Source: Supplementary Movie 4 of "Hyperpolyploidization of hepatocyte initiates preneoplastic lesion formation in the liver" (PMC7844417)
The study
The authors inject young mice with the liver carcinogen diethylnitrosamine (DEN) or saline and study hepatocyte division, nuclear size and DNA content, in liver tissue and in culture.

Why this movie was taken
It is one of several recordings made to follow individual hepatocytes through division. Mice were injected at postnatal day 15 and their hepatocytes isolated at day 25, plated on collagen and filmed from 24 h after seeding. The text discusses this movie with the DEN-treated cells, but its caption does not state the treatment, so that is unsure. Single panel, phase contrast (20x objective), no fluorescent marker; grey levels show cell and nuclear outlines only. Cyan arrows mark the nuclei of the followed cell; yellow arrows, where present, mark the cleavage furrow. One image every 10 min; the printed clock appears to read days:hours:minutes and runs from 0 to 001:04:40 (about 28.7 h over 173 frames). No scale bar is seen in the frames checked.

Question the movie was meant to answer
What happens to the marked hepatocyte, its nuclei and its cell boundary over the recording?

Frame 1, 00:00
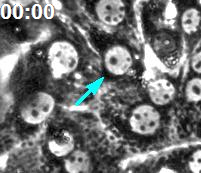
These are primary mouse hepatocytes, re-forming an epithelial sheet on collagen a day after seeding. Their granular cytoplasm, packed with mitochondria and other organelles, looks dark in phase contrast around paler nuclei, and the bright seams between neighbours are cell borders, some perhaps bile canaliculi being rebuilt.

Around weaning, hepatocytes in mouse liver normally begin to become polyploid. Many copy their DNA and complete mitosis but fail cytokinesis, leaving two nuclei in one cell; if both nuclei later enter mitosis together, their chromosomes can share one spindle and yield larger, tetraploid nuclei. DEN, once activated by the hepatocytes' own cytochrome P450 enzymes, alkylates DNA, and the resulting damage could alter whether cells divide, stall or finish cytokinesis. Whether this cell saw DEN or saline is not stated.

The marked hepatocyte is in interphase: its single arrowed nucleus is round and sharply bounded, with one large nucleolus and a smaller one, so ribosome production is probably active and the chromosomes have not condensed. Its borders are only partly traceable, so I cannot be sure that it has just one nucleus, and phase contrast cannot give its DNA content. Most neighbours also have intact nuclei with prominent nucleoli. What remains open is whether this cell enters mitosis and whether a furrow separates its daughters.

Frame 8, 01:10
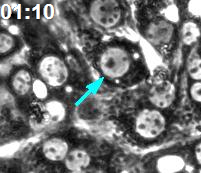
The marked hepatocyte is drawing its cell body together and is probably approaching mitosis. From about 00:40 its cytoplasm forms a denser, dark zone around the nucleus, and by 01:10 a curved border separates it from the cell below, while the bright gap beside it has become more conspicuous. In other cells, loosening of matrix adhesions and cortical actomyosin tension drive such rounding before division; movement or contraction within the re-forming sheet could look similar. The clearer outline encloses only the arrowed nucleus, which favours a mononucleate cell.

That nucleus looks slightly larger, and its main nucleolus has changed from round to angular. Nuclear swelling and nucleolar remodelling would fit late G2 or early prophase, as Cdk1 activity rises and rRNA transcription begins to shut down. However, both nucleoli and the nuclear boundary persist and no condensed chromosomes are visible, so mitotic entry is not yet established. Neighbouring nuclei shift but remain interphase-like.

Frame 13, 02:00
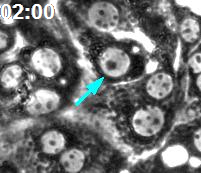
The marked hepatocyte remains in interphase and is tightening its contacts with its neighbours rather than progressing visibly into mitosis. Its nucleus keeps a sharp boundary and nearly the same diameter, and its main nucleolus is still prominent, rounder again by 02:00. The smaller nucleolus looks fainter, but a slight focus change or nuclear rotation could explain that. My earlier reading of nuclear swelling and nucleolar remodelling as signs of approaching mitosis is therefore weakened; late G2 remains possible.

The cell's border changes more. The wide gap beside it becomes a narrower, curved channel plus a separate rounded pocket, and the lower border sharpens into a thin seam. Cortical actomyosin and cadherin junctions are probably reshaping these borders, perhaps with canalicular lumens forming between cells.

In the cells to its left, a bright oval pocket disappears between 01:20 and 01:30, possibly a lumen or vacuole emptying. Granular material then moves aside, revealing an intact interphase nucleus with two nucleoli, not a newly formed one.

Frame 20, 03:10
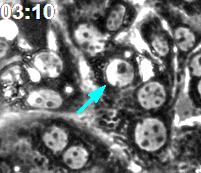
The marked hepatocyte is still in interphase, and its nucleus is turning inside the cell. Its main nucleolus travels from the side near the arrow, along the lower rim, to the opposite side in 70 min, fastest after 02:40. A small dark spot at the nuclear edge circles in the same sense, so the whole nucleus is probably rotating, about half a turn. In other cells, dynein pulling on microtubules, or actin flow transmitted through the LINC complex, turns nuclei this way. Rotation also offers a simpler explanation for the earlier changes in nucleolar outline than approaching mitosis.

The brightening of one side does not follow the nucleolus, so it is probably overlying fluid or thinner cytoplasm rather than condensing chromatin.

The seam with the lower neighbour fades by 03:10; the border may have tilted or become closely apposed, and this alone does not show fusion. Above, the intercellular space widens by 02:40 and then narrows as neighbouring cells reshape, with interphase nuclei coming into view.

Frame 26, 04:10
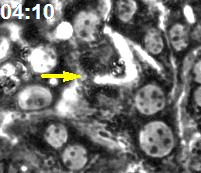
The marked hepatocyte has entered mitosis and begun cytokinesis within about 50 min. At 03:20 its nucleolus is still visible in a mottled nucleus; by 03:30 the nucleolus and sharp nuclear rim are gone, leaving a vague pale area. This fits nuclear envelope breakdown, with Cdk1 activity dismantling lamina and nucleolus. The cell was therefore probably in late G2 or prophase while its nucleus was still turning.

By 03:50 the cell has pulled away from its upper neighbours, opening a wide gap. That gap then closes as the upper half pushes into it, consistent with mitotic rounding followed by anaphase elongation, although chromosomes and spindle are not resolved.

By 04:10 a broad cleft cuts between the two halves mainly from one side, toward the arrowed point opposite. RhoA-driven actomyosin probably powers it. Cytoplasm still seems to join the halves near the arrow, so the furrow could yet complete or regress.

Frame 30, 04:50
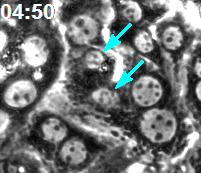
The marked hepatocyte is probably losing its furrow and becoming binucleate. Between 04:10 and 04:30 the cleft thins but still separates the two halves, reaching almost to the opposite border. By 04:40 its inner part has vanished, and at 04:50 dark granular cytoplasm runs between the arrowed nuclei without a visible seam, leaving only a gap along one flank.

Meanwhile, mitotic exit proceeds in both halves. Vague nuclear areas at 04:20 become two small, paler nuclei with clearer rims and dark internal spots, consistent with envelope reassembly, chromatin decondensation and perhaps returning nucleoli. Nuclear division has therefore succeeded even as separation of the cytoplasm appears to fail.

This is not the programmed failure described in rodent liver after weaning, where RhoA is not recruited to the cleavage plane and no contractile ring forms (PMC3485502). Here a furrow cuts deeply before opening again, so the ring, its link to membrane and midzone, or a late step before abscission was probably not stabilised. DNA damage could contribute, for instance through chromatin trapped in the furrow, but unlabelled chromatin cannot show this. Two separated daughters pressed tightly together could also hide their border, so its continued absence will be the test.

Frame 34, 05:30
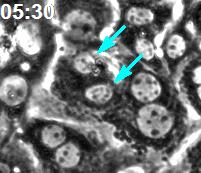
The marked hepatocyte is completing mitotic exit as a probable binucleate cell, rebuilding two interphase nuclei in what looks like one shared cytoplasm. No seam returns between them over these 40 min, and dark granular cytoplasm stays continuous across the former cleavage plane. This strengthens the case for furrow regression, although a tilted, tightly apposed membrane is not yet excluded.

Both nuclei gain sharper rims and seem to enlarge slightly. The lower one changes most, from a vague patch to a clear oval with several dark spots, probably nucleoli re-forming as rRNA transcription resumes. Nuclear import through rebuilt pores and chromatin decondensation would drive this expansion. The upper nucleus also moves a little toward the lower, perhaps as the microtubules between them reorganise.

The gap left on the cleft side narrows, consistent with the cell re-spreading after mitosis. On the opposite flank, the channel beside the left neighbour widens into a continuous bright strip, so contacts there are loosening or being remodelled.

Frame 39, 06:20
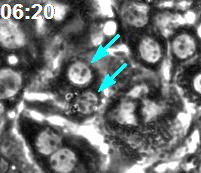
The marked hepatocyte stays binucleate while its neighbour, already binucleate with two large nuclei, enters mitosis. At 05:50 one of the neighbour's nuclei turns streaky, consistent with condensing chromatin; by 06:00 both have lost their rims and nucleoli together, as expected when Cdk1 activity spreads through shared cytoplasm. By 06:20 a dark band, probably the pooled chromosomes, lies between two paler, organelle-poor areas that are likely spindle halves. A third pale area above hints at a multipolar spindle, but poles are not resolved.

The marked nuclei remain in interphase, so this mitotic state has not reached them. That supports a membrane between the cells, now visible as a seam as the neighbour contracts.

Inside the marked cell, both nuclei become rounder, with distinct nucleoli in the upper one. No partition reappears, and a granule cluster passes from the upper nucleus to the lower across the former cleavage plane. If it is intracellular rather than surface debris, it strengthens the case for failed cytokinesis.

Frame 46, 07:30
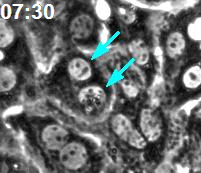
The marked hepatocyte stays binucleate, while its already binucleate neighbour completes a probably multipolar mitosis. The neighbour's dark chromosome band at 06:20 is gone by 06:30, leaving a pale, organelle-poor centre that fits anaphase. By 06:40 vague patches surround it, and by 07:00 three nuclei are re-forming: one small, one elongated and one oval. Their unequal sizes strengthen the earlier hint of a third pole. Two nuclei can bring extra centrosomes into mitosis, and unclustered poles would divide the chromosomes unevenly, so these nuclei may be aneuploid, though phase contrast cannot count DNA. No clear furrow separates them, but cytokinesis could still be hidden; their rims and nucleoli sharpen by 07:30.

As the neighbour re-spreads, the wide gap beside the marked cell closes, leaving a smooth seam curving around its lower nucleus. No partition returns between its two nuclei. The lower nucleus enlarges, consistent with continued import and decondensation, while the granules now lie over it.

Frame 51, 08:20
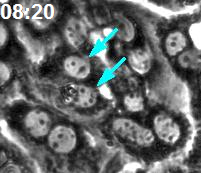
The trinucleate neighbour is re-spreading after mitosis. Between it and the cells on its far side, a narrow pale seam broadens steadily into a smooth, organelle-poor sheet with a bright outer edge. This is probably a thin lamella pushed out by actin polymerisation, and by 08:20 dark cytoplasm has also moved into the area beside the oval nucleus. That nucleus separates from its elongated partner, and its lobed outline becomes a smooth oval, as expected if chromatin decondenses and the new envelope fills out. The smallest nucleus diverges from them: it swells only slightly and turns bright and smooth, its dark spots confined to one edge. It may hold too little chromatin to mature normally, which keeps uneven chromosome segregation plausible.

The marked hepatocyte keeps two interphase nuclei with clear nucleoli. Its lower nucleus becomes more elongated while the granules shift to one end, so they lie outside the chromatin. From 07:50, a bright pocket opens beside this nucleus, perhaps a canaliculus or loosened contact. Dark cytoplasm still joins the nuclei, but a paler fibrous zone now flanks the lower one near the old cleavage plane, so a hidden, tilted border remains possible.

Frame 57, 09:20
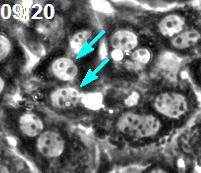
The marked hepatocyte remains in interphase with two nuclei, while a fluid-filled space beside it expands. The bright pocket next to its lower nucleus grows from a narrow oval into a rounded, then broader angular space reaching the nucleus's flank. Meanwhile, the channel higher on the same border breaks up and shortens as dark cytoplasm closes in. Secretion into a sealed canaliculus, with water following osmotically, could produce this, but a vacuole or opening gap is also possible.

Both nuclei keep clear nucleoli and nearly constant spacing, and no partition forms between them. The granules move off the lower nucleus toward the cell edge, exposing its whole oval outline. The earlier use of their movement as evidence for shared cytoplasm should carry little weight, since they could be surface debris.

In the neighbour, the two larger nuclei stay intact, but the third body collapses: after 08:50 it shrinks by about 40% and becomes brighter, keeping a dark spot at its notched edge. It can be followed continuously from the small nucleus, so that nucleus is probably failing, or a vacuole is replacing it. Either way, the three-pole division still rests on the three bodies that formed together at anaphase.

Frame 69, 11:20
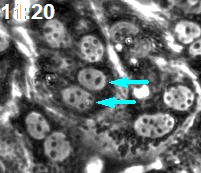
The marked hepatocyte is drawing its two interphase nuclei together, which makes a hidden wall between them less likely. The strip of cytoplasm separating them narrows from about 10:20, and by 11:00 their rims almost touch, with no seam in between. The upper nucleus shifts further toward the neighbour than the lower one, turning the axis of the pair. Microtubule motors acting through the LINC complex probably position both nuclei in one cytoplasm, although crowding or two overlapping daughters could look similar. Both keep sharp rims and clear nucleoli, so neither shows signs of re-entering mitosis.

The fluid space beside the lower nucleus reverses its growth: it becomes irregular by 10:00, breaks into small pockets and is almost gone by 11:20. A canaliculus emptying, or a gap closing, would fit. Higher on that border, a bright slit opens from 10:40 and lengthens, so contacts are still being remodelled.

The neighbour's third body is now a smooth, bright crescent wrapped around the dark notch where its spot lay. That uniform interior fits a vacuole or a collapsed small nucleus better than a healthy one.

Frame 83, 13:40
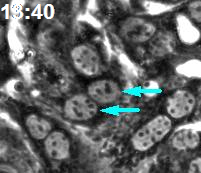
The marked hepatocyte keeps both nuclei in interphase, pressed rim to rim, while lumen-like spaces swell between its neighbours. From 12:10 to 12:30 a bright border sweeps along its flank and under the lower nucleus, outlining both nuclei together with no cleft between them; it then fades unevenly. This supports one binucleate cell after furrow regression. However, no clear seam separates the pair from the speckled nucleus above either, so absence of a visible border is not proof. The lower nucleus becomes rounder, and nucleoli persist in both.

Above the binucleate neighbour, a small bright patch expands quickly between 11:20 and 12:10 into a smooth-edged pocket, then mainly changes shape. A second forms later from smaller pockets. Canaliculi filling by secretion and osmosis probably explain both, though gaps could look alike.

The neighbour's elongated nucleus swings obliquely against its partner. Its bright third body rounds up and still carries the single dark spot at its edge, perhaps the remnant of a nucleolus in a failed small nucleus or an inclusion in a vacuole.

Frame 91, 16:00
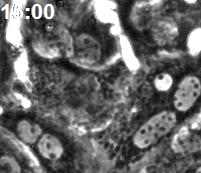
The marked binucleate hepatocyte has re-entered mitosis, about 10 h after its furrow regressed, with both nuclei responding together. From 14:30 to 14:50 their rims and nucleoli blur, as expected in prophase; by 15:00 both nuclei are gone, leaving one vague central area in granular cytoplasm. Nuclei in nearby cells stay sharp, so a general focus loss is unlikely. Cdk1 spreading through shared cytoplasm would break down both envelopes in step, letting the two chromosome sets meet on one spindle, although neither chromosomes nor poles are resolved.

The cell also rounds: bright curved borders now bound it above and below, with no partition between. This strongly supports failed cytokinesis, and the upper border places the speckled nucleus, still in interphase, in a separate cell. Ten hours is short for a whole interphase, but just before this mitosis each nucleus covers about 1.7 times its area at 05:50, close to the size of the parent nucleus before the first division. That fits DNA replication without showing it.

The channel beside the cell widens as it retracts. In the neighbour, the bright body becomes round and uniform around its dark spot, more like a vacuole than a living nucleus.

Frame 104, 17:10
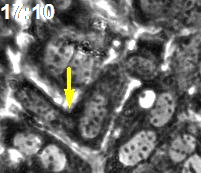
The marked hepatocyte has gathered the chromosomes of its two nuclei onto one spindle and divided them into two new nuclei. At 15:20 a single dark plate lies between two pale, organelle-poor spindle halves; by 15:40 the plate is gone and the pale zone is bow-tie shaped, fitting anaphase. The nuclei re-form long, with many nucleolus-like spots by 16:30, and look larger than those after the first mitosis. That fits pooled chromosome sets, although DNA content is unmeasured.

A furrow cuts in from the upper side by 16:00 and is deepest at 16:30-16:40; at 16:30 a thin bright line runs on from its tip to the opposite border. From 16:50 the tip backs away, and by 17:10 the dark cytoplasm joining the halves beneath it is more than twice as wide as at 16:40. This furrow is therefore regressing too, after almost crossing the cell, though a tilted membrane could be hidden.

An upper neighbour with two nuclei pressed together also divides: both are gone by 15:10, one metaphase-like band lies there at 15:20, and a nucleus re-forms by 16:10. A thin line beside that nucleus from 15:50 becomes a bright seam by 17:10, perhaps a new border, but its sister nucleus is not identified, so cytokinesis is unclear.

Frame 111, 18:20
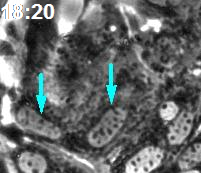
The marked hepatocyte's second furrow is regressing, leaving it probably binucleate again. Its sharp cleft blunts into a U by 17:20, then shallows and fades; by 18:20 granular cytoplasm runs between the two nuclei with no visible partition. The contractile ring has probably lost its hold on the membrane, though a tilted border remains possible. Both nuclei stay long with many nucleolus-like spots, and the one nearer the vacuole-bearing neighbour tilts as the cell re-spreads and the bright seam there disappears.

The cell above, whose two nuclei lie pressed together, now divides. Both nuclei blur together by 17:30, consistent with shared Cdk1 activation and envelope breakdown. At 18:00 one dark chromosome plate separates two pale, organelle-poor spindle halves; by 18:10 two dark sets stand apart across a pale midzone, a clear anaphase. Two nuclei have thus joined one bipolar spindle. Its cytokinesis is unresolved at 18:20, and its rounding may also help reshape the marked cell's cleft.

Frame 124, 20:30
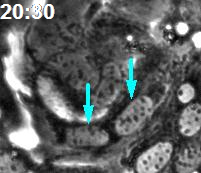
The marked hepatocyte remains in interphase after its second mitosis and is gathering its two nuclei, which supports renewed binucleation. The left nucleus moves toward its partner, fastest between 18:40 and 19:20, until only a thin strip of dark cytoplasm separates them. As before, microtubule motors could pull them together, but the bulging cell above may also push them. No partition is visible, although a membrane hidden in that strip remains possible. Both nuclei keep their spots; the left one's rim looks softer, perhaps from tilt or focus.

From 19:00, a bright border outlines the upper cell's convex base and widens into a crescent, leaving both marked nuclei outside it with no branch between them. Inside, rims and nucleoli return around two nuclei after its anaphase. By 19:50 a dark curved line lies between them, perhaps a new cell border or merely a strip of cytoplasm, so its cytokinesis remains unresolved.

At the marked cell's outer flank, a smooth, organelle-poor zone appears, probably a spreading lamella.

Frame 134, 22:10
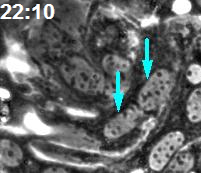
The marked hepatocyte brings its two interphase nuclei fully together, strengthening the case that its second cytokinesis also failed. The left nucleus moves toward its partner and tilts into line with it. The strip of dark cytoplasm between them narrows from 21:00, and by 22:10 their ends almost touch with no visible seam. Both keep clear rims and many nucleolus-like spots. From 20:50 a bright border appears along the outer flank; by 22:10 its lower part curves beneath the pair without branching between them, although a tightly apposed membrane is still possible. A small pocket opens on that border at 21:40, perhaps a canaliculus or a local gap.

The upper cell flattens after mitosis, and its bright basal crescent shrinks from 21:20. A thin line now runs between its nuclei and up into the cytoplasm, favouring a new border and completed cytokinesis over mere cytoplasm, but not proving it. Its right nucleus becomes constricted, either lobed or two overlapping bodies, so uneven segregation is possible.

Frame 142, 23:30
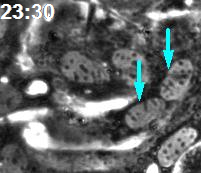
The marked hepatocyte stays in interphase with its two nuclei end to end, about 8 h after its second anaphase, while spaces along its borders are remodelled. No seam appears between the nuclei, so renewed binucleation remains the better reading. A bright pocket lodges on the outer flank where they meet, by 22:40, then shrinks and is gone by 23:20 without extending into a partition. Rims and nucleolus-like spots persist; the left nucleus's notch becomes clearer, probably an envelope fold or lobe from cytoskeletal pressure.

The space beneath the upper cell lengthens into a broad channel, most rapidly around 22:40 to 23:00. The two bright lines below the marked cell become one thick band, while granular cytoplasm fills its formerly smooth left extension. Canalicular filling or cell retraction could explain the widening spaces.

The upper cell probably did complete cytokinesis. From 22:20 to 23:00 a thin line runs from a cleft in its upper margin down between its two nuclei, and small bright pockets open along it at 22:40, like lumens on a young border. They mostly fade by 23:20 and the lower stretch of line becomes hard to follow, so this is not certain. The marked pair shows no such line.

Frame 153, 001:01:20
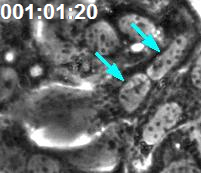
The marked hepatocyte is spreading a broad, organelle-poor sheet away from its nuclei, while those nuclei stay in interphase, end to end. From 23:50 a smooth grey area with a bright rim replaces the bright gap at the cell's far end. It merges with the cell's own smooth zone by about 00:40, and the front then bulges outward as dark granular cytoplasm draws back around the nuclei. Actin-driven lamella growth that excludes organelles would explain this, although a swelling bleb or a flat neighbour could look alike.

The space under the upper cell breaks into pockets by 00:10 and is reduced to a thin bright line by 01:20. A canaliculus emptying or the spreading sheet closing a gap would fit.

The left nucleus shortens into a teardrop and its partner narrows to a rod, probably under cytoskeletal or crowding forces. Both keep nucleolus-like spots and show no sign of a third mitosis. No seam appears where they touch, so this still favours binucleation, without excluding a tightly apposed border.

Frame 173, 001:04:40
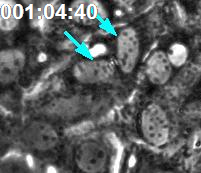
The marked hepatocyte ends the recording in interphase, probably binucleate, about 13 h after its second anaphase. Its nuclei swing from end to end into an L, mostly after 03:00, as the right one becomes an upright oval and the left turns across its base. They stay in contact, with no visible partition. By 02:30 a bright seam facing the vacuole-bearing neighbour runs past both without branching between them, supporting shared cytoplasm, though a tightly apposed membrane remains possible. The left nucleus looks ring-like for one frame at 02:10 and then keeps a softer, faintly streaked outline, more likely tilt or overlying material than mitotic entry.

The spreading sheet loses its bright rim by 02:30 and granular cytoplasm re-enters it, consistent with a lamella closing the gap and flattening. Small bright pockets in the angle between the nuclei give way to one large pocket by 04:10, perhaps a canaliculus or vacuole formed by fusion.

Overall, this cell probably divided its nuclei twice and lost both furrows, and its second mitosis pooled the chromosomes of two nuclei. Its final nuclei have hardly changed in area since 19:30, unlike the nuclei after the first division, which nearly doubled before mitosis, so nothing suggests a third round. DNA content and any DEN effect remain untested here.

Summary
Weaning-age hepatocytes can become polyploid by dividing their nuclei without separating their cytoplasm. The marked cell begins with one visible nucleus, which rotates at about 02:00-03:10. Its nucleolus and nuclear rim disappear by 03:30, consistent with envelope breakdown, and a cleft forms by 04:10. The cleft has regressed by 04:50, leaving two nuclei that rebuild rims and nucleoli and come together by 11:20.

Both nuclei lose their rims and nucleoli together by 15:00, probably because shared Cdk1 activity reaches both. One chromosome plate lies on one bipolar spindle at 15:20, anaphase follows by 15:40, and two long nuclei re-form. The second furrow is visible by 16:00, deepest at 16:30-16:40, backs away from 16:50 and is lost by 18:20. The nuclei meet end to end by 22:10 and stay in interphase to 001:04:40.

Other binucleate cells also send paired nuclei into mitosis together: a neighbour (05:50-07:00), probably on a three-poled spindle with its smallest nucleus later failing, another above (15:00-15:20, one plate), and the cell directly above (17:30-18:10), which probably does form a border. The sheet meanwhile keeps remodelling its contacts and possible canaliculi.

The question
The marked hepatocyte probably divides its nuclei twice and fails cytokinesis twice: one nucleus, then two, then one shared spindle, then two again. The movie answers this largely but not completely. Nuclear number is clear at 00:00, 04:50, 09:20, 18:20 and 001:04:40. The shared plate is at 15:20, and the furrows and their loss are at 04:10-04:50 and 16:00-18:20. Synchronous re-entry onto one plate is the best evidence that the first cytokinesis failed. The second failure has no such test. In another recording of this study, a hepatocyte that completed cytokinesis showed a bright seam between its daughters within about an hour, and it stayed for the remaining 19 h or so; no such seam appears here in over 10 h. That cell lay at an open edge, so in this crowded sheet a tilted or tightly apposed membrane could still be hidden. DNA content, chromosome segregation and any DEN effect remain unanswered.

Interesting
1. Both furrows cut in mainly from one side, almost cross the cell, then regress. This differs from the programmed failure described after weaning, in which no ring forms (PMC3485502). The ring may ingress normally but fail to anchor at the midzone or to reach abscission. I am fairly sure of the regression, less of the cause. Live imaging of myosin, anillin and a membrane marker, with chromatin labelled to find bridges, would test this.

2. About 11.5 h separate the two mitoses, against about 15 h in another followed cell of this study. Each nucleus grows about 1.7-fold in area between them, back to the parent's size, which fits replication. The cell may replicate quickly or enter with incompletely replicated DNA. The interval and growth are measured; replication was not observed. A PCNA or FUCCI reporter, then DNA measurement in the same cell, would distinguish these.

3. The nuclei after the second mitosis re-form long, with many nucleolus-like spots, and one or both stay elongated for about 13 h. Almost 4 h after anaphase they cover about 1.6 times the area of the first-division nuclei at the same age. Pooled chromosomes could enlarge them and supply more nucleolar organisers, while spindle geometry or crowding could set the shape. Shape and size are clear, the explanation a guess. Fibrillarin staining, rDNA FISH and lamin imaging, with and without actin or microtubule drugs, would help.

